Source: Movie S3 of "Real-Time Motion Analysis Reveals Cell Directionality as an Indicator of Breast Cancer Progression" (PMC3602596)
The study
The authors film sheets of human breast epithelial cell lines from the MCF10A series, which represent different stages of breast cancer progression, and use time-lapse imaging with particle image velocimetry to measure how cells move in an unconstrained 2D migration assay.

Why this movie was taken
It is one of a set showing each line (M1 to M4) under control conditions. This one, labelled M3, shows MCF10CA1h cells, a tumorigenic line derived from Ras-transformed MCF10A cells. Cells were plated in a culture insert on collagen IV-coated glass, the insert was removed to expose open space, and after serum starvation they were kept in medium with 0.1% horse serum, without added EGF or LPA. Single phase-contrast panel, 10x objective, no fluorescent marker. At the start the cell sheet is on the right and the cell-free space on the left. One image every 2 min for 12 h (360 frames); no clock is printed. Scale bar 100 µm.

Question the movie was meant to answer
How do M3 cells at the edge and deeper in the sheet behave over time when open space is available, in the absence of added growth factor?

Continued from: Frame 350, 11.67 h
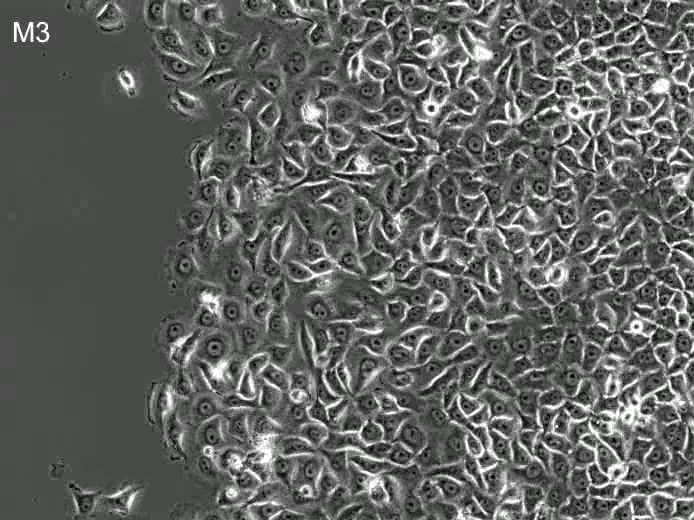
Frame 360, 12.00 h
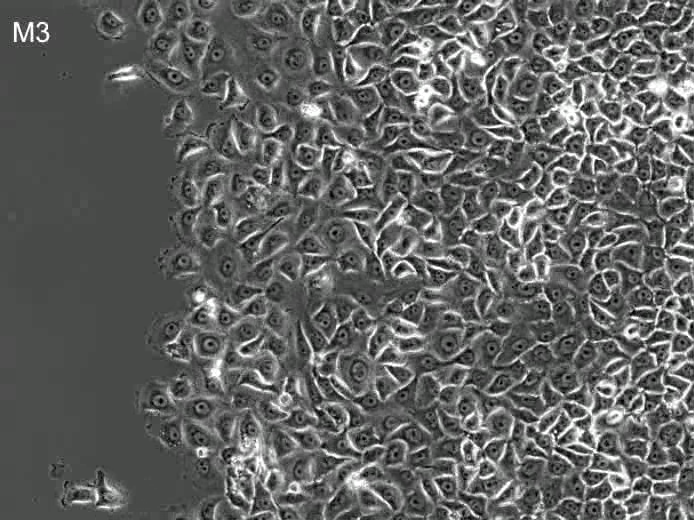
The sheet finishes still advancing cohesively, by up to about half a cell width, without added EGF or LPA. On the lower lobe, a contracted cell lying along the margin spreads into a broad, flat cell by about 11.8 h. A large cell several rows behind it flattens and moves forward at least as far as most of the edge, again suggesting that followers crawl rather than being merely towed.

The two isolated cells change from thin contacts to a broad side-by-side apposition by 12.00 h, so cells outside the sheet can probably still form junctions. The isolated upper cell elongates, rounds by 11.90 h and elongates again toward the sheet, with little net travel.

Deeper behind the upper front, both of the cells that had rounded earlier divide almost together, each splitting into a bright pair between about 11.67 and 11.80 h, so the starved sheet is still proliferating. Another cell rounds for only about 15 min and becomes angular again, suggesting contraction. The smooth area widens again, so its earlier shrinkage was temporary.

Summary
MCF10CA1h cells migrate into open space as a connected but loosely ordered sheet. Marginal cells extend lamellae while cells many rows back also travel toward the gap. Junctions, probably cadherin-based, keep the mass continuous yet yield at single cells.

At 0 h the front was uneven and the cells behind it were crowded. It advanced at about 40 µm/h for 1.5 h, about 55 µm/h until 7.3 h, 33 µm/h until 9 h and 44 µm/h thereafter, covering about 560 µm by 12 h. Leadership shifted between lobes. A bay lagged from about 3 to 4.3 h, then mostly kept pace without closing, and filled between about 7.4 and 8.3 h. The upper notch closed after 10 h.

Marginal cells separated at about 2.1, 3.5, 7.0, 7.7 and 9.6 h, and all but the first were seen to be rejoined by the sheet. Behind the edge, cells alternately spread, narrowed and aligned. About nine likely divisions were seen, among hundreds of cells, so migration and spreading probably drive the advance. Other rounded cells shrank to bright remnants or relaxed, so rounding did not always mean mitosis.

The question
Without added growth factor, edge cells spread, advance and exchange leadership, while deeper cells follow with less speed and direction as time passes. In the first 3 h, cells as far as 300-400 µm behind the front move toward the gap at 45-50 µm/h, as fast as those near the edge, and almost none move backward. After 9 h they still make about 35 µm/h within 200 µm of the edge but only about 20 µm/h beyond 300 µm, with much sideways motion and roughly one measurement in eight pointing away from the gap. The sheet therefore begins as a nearly uniform flow and becomes a stretching, swirling one, without obvious tearing. Single cells can differ: the large oval cell about 300 µm back moves roughly 120 µm between 9.86 and 12.00 h, while the edge averages about 80 µm.

The movie answers the descriptive question clearly for the edge and well for average interior motion, but few interior cells can be followed singly. The 0.00, 5.21, 8.26 and 12.00 h frames show the advance. In the companion control movies, M1 advances about 200 µm, M2 nearly 800 µm in a much straighter flow, and M4 about 270 µm. M3 is thus fast without added factor, but speed does not simply rise along the series. MCF10CA1h carries an activating PIK3CA mutation on its HRAS-transformed background (PMC2821407); the movie cannot show whether Ras, PI3K, residual serum or autocrine ligands supply the drive.

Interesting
1. Separated leaders often rejoin, and the wider front continues without them. Adhesion may be weak but renewable, letting leadership turn over; in other epithelia, followers pull on future leaders before these protrude (PMC6110746). Separation and rejoining are clear; the junctional mechanism is a guess. Image E-cadherin-GFP, then block E-cadherin or ablate leaders while measuring followers.

2. Cells behind the central lobe broaden and narrow within minutes without visible tears, and a smooth area there repeatedly widens and shrinks. Local tension and crowding may set cell area reversibly. The shape changes are clear; the cause is uncertain, and a small gap remains possible in the smooth area. Membrane and nuclear labels with traction imaging, plus myosin II inhibition, would test this.

3. A few unusually large cells, some with concentric outlines, travel with the sheet, and the one followed outpaces its depth. They could be polyploid or cell-in-cell structures, or simply well spread. Size is clear; identity is low confidence. DNA content staining, confocal membrane imaging and single-cell tracking could distinguish these and show whether they migrate differently.

